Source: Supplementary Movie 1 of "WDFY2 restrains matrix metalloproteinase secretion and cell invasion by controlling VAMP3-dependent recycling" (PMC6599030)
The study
The authors ask what WDFY2, a protein with a lipid-binding FYVE domain and seven WD40 repeats, does in the endocytic pathway of cultured human cells. They examine where it sits, which proteins it binds, and what happens to membrane traffic and cell invasion when its level is changed.

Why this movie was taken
It is part of the basic description of where WDFY2 is located in living cells. The cells are hTERT-RPE1 (a human cell line) stably expressing GFP-WDFY2; no drug treatment or knockout is mentioned for this movie. There is one panel with one channel, shown in grey: brighter means more GFP-WDFY2. The view is a close-up of an endosome labelled with GFP-WDFY2. Images are deconvolved widefield, one every 2 s; the printed clock runs from 00:00 to 01:00 (read as min:s, which fits 31 frames). Scale bar 1 µm.

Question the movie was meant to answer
How is GFP-WDFY2 distributed on an endosome, and do its distribution and the shape of the labelled structure change over time?

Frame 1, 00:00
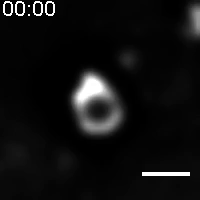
The endosome here is a sorting station: its limiting membrane encloses a fluid lumen, and cargo taken up from the cell surface is either kept for degradation or sent back through tubules and buds pulled from the membrane. In other work, FYVE domains bind PtdIns3P, a lipid made on early endosomes mainly by the kinase VPS34, and WD40 repeats fold into propellers that hold partner proteins. WDFY2 could therefore link this lipid to trafficking machinery. The movie asks whether it coats the endosome evenly or gathers in domains, and whether these change within a minute.

At the start, GFP-WDFY2 lies on the limiting membrane of a vacuole about 1 µm across, forming a continuous rim around a dark lumen, so little of the protein is inside. It is clearly uneven: one pole carries a much denser, tapered cap that draws the endosome into a teardrop about 1.4 µm long. The cap may be a WDFY2-rich domain where membrane is being drawn into a tubule, but a cluster of short tubules or a small docked endosome would look similar at this resolution. Since the cap is saturated, its enrichment cannot be measured, and stacked membrane could add to it. A single frame cannot show whether it is growing. Other labelled structures lie nearby, probably separate endosomes.

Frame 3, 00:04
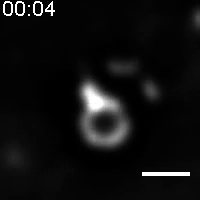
The endosome keeps its WDFY2-rich domain at one pole while reshaping it within seconds, which fits membrane being drawn out towards a tubule. The broad cap first gathers into a compact mass off to one side, then narrows into a tapered spike, with a weaker shoulder of GFP-WDFY2 spreading along the adjoining rim. By 00:04 a very faint wisp continues a few tenths of a micrometre beyond the spike, possibly the first thin tubule; nothing like it was visible before. The vacuole rounds up and shifts about 0.3 µm away from the spike, so the tip-to-centre distance rises modestly, from roughly 0.85 to 1.0 µm. The bright tip does not advance: it moves the same way as the body, by only about 0.2 µm, so the lengthening comes from the body outrunning it.

Opposing pulls from microtubule motors could produce this, as on other endosomes, but rotation of the endosome or a cluster of short tubules rearranging remains possible. The rest of the rim stays continuous and dimmer, so the domain persists without WDFY2 leaving the remaining membrane. Small labelled carriers nearby change position between frames; none is seen to detach from or fuse with this endosome.

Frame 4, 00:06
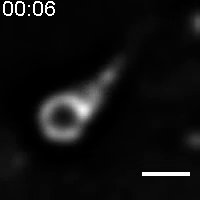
The endosome now carries a true tubule, which strengthens the reading of the WDFY2-rich pole as a site of membrane extension. Within 2 s the compact cap gives way to a thin process of about 1.2 µm beyond the rim, with a fainter extension further out. GFP-WDFY2 stays densest at the tubule base and continues along the process with a weaker bead partway, so it marks both neck and tubule. The mass at the pole is much dimmer than before, as expected if membrane spread into the tubule, though some could have detached or left focus.

The vacuole shifts about 0.9 µm, broadly away from the tubule, while the projection's direction swings by roughly 70°. The tip-to-centre distance grows from about 1.0 to 1.7 µm, or 0.35 µm/s, and the vacuole itself travels at about 0.45 µm/s, both within the range of microtubule motors, so opposing pulls are plausible. Either the endosome rotated or a second tubule replaced the first spike; 2 s sampling cannot decide. The bead could also be one of the neighbouring carriers, no longer seen separately, overlapping or joining the tubule.

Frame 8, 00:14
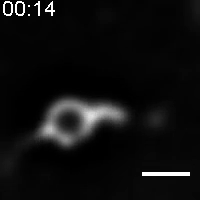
The endosome now draws out membrane at two nearly opposite poles, so tubulation is not confined to one fixed site. The original tubule first shortens by about 0.4 µm in 2 s, through recoil, loss of its tip or loss of focus, then regrows slightly into a thin, curved taper by 00:10 and persists as a thicker, hooked process. Its bend suggests slack membrane or a curved microtubule track.

Between 00:12 and 00:14 a fainter, thinner process appears at the far side from a small GFP-WDFY2-rich base. It points toward dim labelled structures already nearby, so one of these could have docked instead. WDFY2 also thickens a small rim bulge, visible since 00:10, which has not extended.

That bulge stays in place while the old tubule's base shifts roughly 35° in the last 2 s, so rigid rotation alone, suggested earlier, is unlikely here; the neck probably slides through fluid membrane. The old base dims as the new one appears, hinting at WDFY2 redistribution, though focus could contribute. No fission is resolved.

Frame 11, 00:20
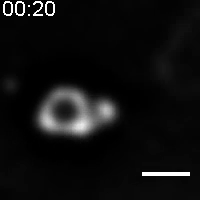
The endosome pulls its tubule out and then takes much of it back, suggesting that pull and membrane tension alternate within seconds. The hooked tubule first straightens to about 1 µm beyond the rim, and its GFP-WDFY2 dims as expected if it thins under tension. It then shortens to about 0.6 µm, and by 00:20 it ends in a WDFY2-rich bead joined to the vacuole only by faint signal. This could be a narrowing neck before fission, or a slack tubule balling up or seen partly end-on; separation is not resolved.

A faint far-side process is still present at 00:16, but it leaves the rim about 45° further round, close to where the small bulge had been. The first one may have slid, or the bulge may have extended while the first withdrew; a drifting neighbour could look similar. By 00:18 it is gone, so far-side extension is brief.

WDFY2 itself redistributes: the rim is fairly even at 00:16 except at the tubule base, then two dense patches form at corners of a flattening vacuole. One arises by 00:18 where the far-side process had just been, perhaps membrane taken back with its WDFY2. By 00:20 the densest site lies about 55° from the earlier tubule base, and the faint link now leads toward it. The neck may have slid, carrying WDFY2, or new patches may have formed where membrane is bent or pulled.

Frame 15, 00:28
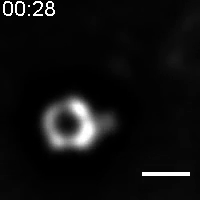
The endosome reels its bead-ended tubule back in, which argues against the narrowing neck at 00:20 having been a step to fission. The bead closes from about 0.85 to 0.6 µm from the vacuole centre by 00:22 and is part of the rim by 00:24. Slack membrane recoiling after a motor lets go would do this, although a briefly detached bead re-fusing would look alike.

Meanwhile the WDFY2 patch at the opposite corner sharpens into a spike, then blunts by 00:26, when a short bud rises elsewhere and is gone 2 s later. The patch was dense before it became a spike, but it had itself arisen on the side where a faint process withdrew after 00:16. WDFY2 patches may therefore be left by retracting membrane as well as mark membrane about to deform.

On the tubule side, WDFY2 gathers into two dense patches, then a bright crescent, perhaps including protein returned with the tubule. Summed over the endosome and its processes, GFP-WDFY2 is also about a sixth higher than at 00:16, which redistribution alone does not explain; fresh recruitment, membrane returning to focus or a focus shift could. A stub about 0.4 µm long now leaves this domain, much dimmer than its base: a new thin tubule, or a neighbouring carrier in contact.

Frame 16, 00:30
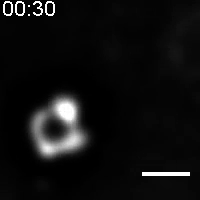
The endosome splits its WDFY2-rich crescent into separate domains, and one of them condenses. The patch at one end becomes a saturated mass about 0.45 µm across that bulges beyond the rim, while its partner dims and forms a blunt corner. The rim between them, near where the stub left, is now weakly labelled. The two patches and the smaller one at the third corner keep roughly their positions around the vacuole, so whole-body rotation explains little. WDFY2 may have moved along the membrane into one domain, but a tubule folding up or pointing along the viewing axis would also look like this, as would a docked vesicle.

The stub is gone as a separate process while the vacuole moves about 0.3 µm away from its side. The blunt corner may be its remnant, so recoil is plausible, but detachment or loss of focus cannot be excluded, and no free carrier is seen nearby. The stub was therefore short-lived, like the earlier far-side process.

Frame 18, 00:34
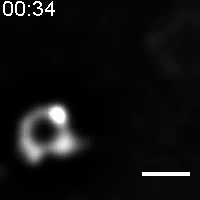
The endosome briefly spreads out its WDFY2-rich mass and gathers it again at nearly the same place, so the domain is reversible but its site persists. By 00:32 the mass flattens into an arc with far less saturation while the adjoining rim brightens, as if protein or folded membrane had spread along it; by 00:34 it is compact and saturated again. A short tubule swinging along the viewing axis, or a focus shift, could look the same.

Meanwhile the blunt corner draws out into a faint, tapered process from a dense WDFY2 base. Its tip barely moves, while the vacuole shifts about 0.25 µm away in the last 2 s. The tip may therefore be held, perhaps on a microtubule, while the body is pulled.

The far-side corner behaves like the mass. At 00:32 its WDFY2 lies as a dense arc on the rim, with a separate small spike about 70° away; by 00:34 the spike is gone and a single blunt corner sits within about 10° of its 00:30 place. All three WDFY2-rich sites thus return to their earlier bearings, which points to short-lived spreading and a transient protrusion around sites that last a few seconds, and against lasting rotation of the whole vacuole.

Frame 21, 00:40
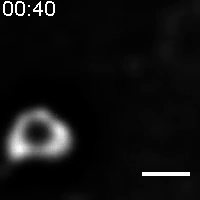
The endosome dissolves its densest WDFY2 domain within about 4 s, so the persistent site described at 00:34 was itself temporary. At 00:36 the mass shrinks and GFP-WDFY2 extends along the adjoining rim; by 00:38 that region is weakly labelled. Protein spreading through the membrane as a folded tubule relaxes fits this sequence, and the opposite rim brightens, but focus change or undetected fission could contribute. No comparably bright free carrier appears.

The endosome also takes back its tapered process, which collapses into a dense bulge by 00:36. A short spike remains at 00:38, then flattens into a broad crescent by 00:40, consistent with membrane tension winning over a weakening pull.

WDFY2 meanwhile gathers along the opposite rim and then at a sharper corner, with faint signal beyond. This may be a new pulling site, although a dim neighbour lay there earlier. Both dense patches shift round the rim in the same sense during the last 2 s, so partial rotation is possible; the third corner does not follow.

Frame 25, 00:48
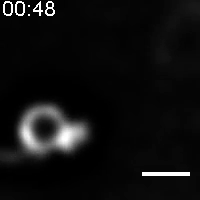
The endosome draws its broad WDFY2-rich crescent into a new tubule, renewing extension on the side where membrane had just been taken back. The crescent first condenses into a patch at one end (00:42). A hooked process then grows from this region by 00:44 and straightens into a tapered spike by 00:46, as slack membrane would under rising pull. Its tip goes from roughly 0.85 to 1.05 µm from the vacuole centre, while the vacuole itself drifts about 0.15 µm the same way, so here the body follows the process and is not drawn away from it.

By 00:48 the spike gives way to a blunter bud with a dense base about 50° round the rim, and the vacuole is rounder. This fits partial recoil with the neck sliding through fluid membrane, although a second protrusion or a docked carrier is possible. The opposite WDFY2 patch barely turns in those 2 s, arguing against rigid rotation.

That patch is densest at 00:44, then spreads and dims. Beside it a faint process remains visible, swinging direction and reaching out of view; it may be a thin tubule under tension or a passing neighbour. No fission is resolved.

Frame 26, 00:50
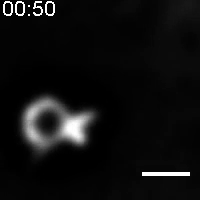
The endosome divides its WDFY2-rich bud into two prongs, so this domain now seems to feed a branched tubule, or two tubules sharing one base. The dimmer part of the bud draws out into a thin, tapered process reaching about 1 µm from the vacuole centre, up from roughly 0.9 µm. The dense part moves outward, saturates more fully and forms a shorter, thicker prong at about 0.8 µm. The vacuole shifts only about 0.1 µm, partly toward the bud, so the prongs themselves advance, as the spike did at 00:46 and unlike the extensions at 00:04 and 00:34, where the body moved away. Motors pulling on separate tracks could split the bud this way, although a docked carrier would look similar. The blunt bud at 00:48 may therefore have been two unresolved protrusions rather than a recoiling tubule.

On the opposite side, the GFP-WDFY2 patch spreads into a more even rim. The faint distant process is no longer visible there, and only a short, dim taper remains, possibly its retracted remnant.

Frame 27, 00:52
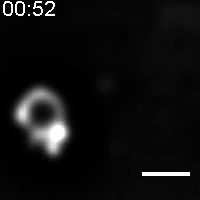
The endosome loses its two-pronged form and draws its WDFY2-rich domain back against the vacuole, so the branching at 00:50 was short-lived. The thin prong, which reached about 1 µm from the vacuole centre, is gone, while GFP-WDFY2 forms a rounder, saturated mass against the rim. Recoil of the prong into this mass is the simplest reading. Fission is possible: a very faint spot now lies about 0.65 µm from the prong's former tip, but it is much dimmer than the prong was and its origin is unclear.

One short, thick process persists, its tip about 0.9 µm from the centre. It and the mass sit about 40° further round the rim, while the dim taper beside them keeps its bearing. This again favours a base sliding through fluid membrane over rigid rotation, though the process could be new. The vacuole shifts about 0.25 µm, broadly away from it, consistent with opposing pulls.

Across the vacuole, WDFY2 condenses from a broad arc into a distinct patch at a blunt corner, perhaps another site under pull.

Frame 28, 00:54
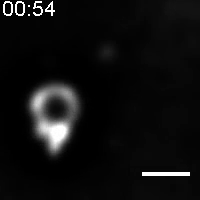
The endosome swings its vacuole into line with a WDFY2-rich process that is apparently held in place. The vacuole shifts about 0.3 µm, while the saturated mass and the process tip move less than about 0.05 µm. The tip-to-centre distance hardly changes, staying near 0.95 µm, so the body circles the held process without stretching it. The mass and process now form one wedge pointing away from the vacuole, as expected if a tubule is anchored, perhaps on a microtubule, while another force moves the body.

All the WDFY2-marked features turn round the vacuole in the same sense, the mass by about 30° and the others by about 15–20°. Pivoting about the held base therefore explains much of this step, with some neck sliding still possible. The dim taper draws in to a brighter shoulder beside the mass, and the WDFY2 patch across the vacuole dims as its corner rounds, suggesting that pull there eased.

A faint spot farther off brightens about 0.65 µm from its earlier position, and may be a moving carrier; its origin remains unknown.

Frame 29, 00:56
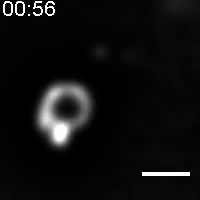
The endosome takes back the tip of its WDFY2-rich process while the vacuole keeps swinging about the same base, so this base still appears held although pull on the tip has probably eased. The tapered wedge becomes a compact, saturated knob: its tip retreats about 0.2 µm, and the tip-to-centre distance falls from roughly 1.0 to 0.8 µm. The knob stays broadly joined to the rim and no new bright carrier appears, so recoil of slack membrane is more likely than fission, though a tip tilting out of focus would look similar.

The vacuole shifts about 0.25 µm sideways while the dense mass moves only about 0.05 µm. The mass, the shoulder beside it and the WDFY2 patch beyond that all turn about 20–30° in the same sense, supporting the pivoting inferred at 00:54 over neck sliding. The shoulder and patch are now linked along a straighter, brighter stretch of rim, perhaps membrane under tension or WDFY2 spreading between them.

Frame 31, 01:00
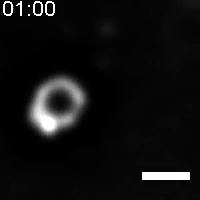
The endosome merges its WDFY2-rich shoulder and knob into one broad cap and takes most of the knob back towards the vacuole, a further sign of membrane recoiling as pull eases. At 00:58 the knob first sharpens slightly into a wedge, its tip about 0.85 µm from the vacuole centre, while the shoulder brightens and joins it; by 01:00 the tip is back at about 0.7 µm. Protein spreading between neighbouring domains, or folded membrane flattening, could explain the merger.

The knob's hold loosens in two steps. By 00:58 it has slipped about 0.1 µm toward the shoulder's side while the vacuole moves only about 0.05 µm; it then moves about 0.2 µm in roughly the same direction as the vacuole, so its apparent anchor has probably let go or is being carried along. Across the vacuole, WDFY2 thickens modestly at two blunt corners.

Over this minute GFP-WDFY2 never leaves the limiting membrane, yet it repeatedly concentrates where membrane protrudes. Protrusions come and go within seconds, with no resolved fission. Whether WDFY2 helps form them or only marks them cannot be told from localisation alone.

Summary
The endosome is a sorting compartment whose limiting membrane can be drawn into tubules. GFP-WDFY2, probably recruited partly through FYVE binding to PtdIns3P, coats this membrane and largely spares the lumen. At 00:00 a dense WDFY2 cap occupies one pole of a vacuole about 1 µm across, and by 00:06 a thin labelled tubule extends about 1.2 µm beyond the rim. The endosome then alternates between extension and recoil. A bead-ended tubule at 00:20 rejoins the rim by 00:24, a tapered process at 00:34 collapses by 00:36, and a new spike at 00:46 is followed by two prongs at 00:50. These merge back by 00:52, and by 01:00 only a broad cap remains. WDFY2-rich domains form, move and disperse within seconds, while the rest of the rim stays labelled. Motor pull opposed by membrane tension is a plausible cause, and actin forces at tubule bases are another: in other work in the same cell line, tubules on macropinosomes emerge from actin-rich subdomains carrying coronin1B (PMC8325962). None of these was measured here, and no fission is resolved.

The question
The movie answers this partly, and clearly for the main pattern. GFP-WDFY2 lies unevenly on the limiting membrane: a continuous, dimmer rim carries denser patches, often at the bases of protrusions and sometimes along them (00:00, 00:06, 00:20, 00:34, 00:52). Both distribution and shape change between frames 2 s apart; compare the teardrop at 00:00, the three patches at 00:34 and the single cap at 01:00. It remains unclear whether patches are true enrichment or unresolved folded membrane, because the brightest are saturated and no general membrane marker is present. The same study's movie of endogenous tagged WDFY2 shows mainly discrete spots and short tubules on EEA1-marked rims, with most of the rim showing little WDFY2. That favours real domains, and suggests that the continuous rim here may partly reflect expression of GFP-WDFY2 or the display range. One optical view cannot fully separate new tubules from rotation, docking or focus change. One endosome cannot show how typical this is.

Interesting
First, WDFY2 patches and protrusions were linked without a fixed order. A faint process lasting to 00:16 was followed by a patch on that side at 00:18, which sharpened into a spike by 00:22. WDFY2 may mark membrane primed to deform, or be left where membrane has been taken back. Confidence is low, since a hidden bud could make the patch. Imaging with a membrane marker at higher resolution, then repeating without WDFY2, would test order and need.

Second, extended membrane usually appeared to be taken back, notably the bead between 00:20 and 00:24. Many tubules may be failed or exploratory attempts at carrier formation. Confidence is moderate for retraction, low for purpose. Faster volumetric imaging with labelled recycling cargo and a fission-machinery marker could separate recoil from release.

Third, the vacuole moved while a process tip or base stayed nearly still (00:32–00:34, 00:52–00:56), and at 00:52–00:54 it swung about the process without lengthening it, suggesting an external anchor. Confidence is moderate for the relative motion, low for the anchor. It could be a microtubule or actin: in the study's companion movie, the densest GFP-WDFY2 regions overlap or adjoin Coronin1B, an actin-associated protein. Co-imaging microtubules, actin and ER, with acute motor inhibition, microtubule depolymerisation or actin disruption, would test this.

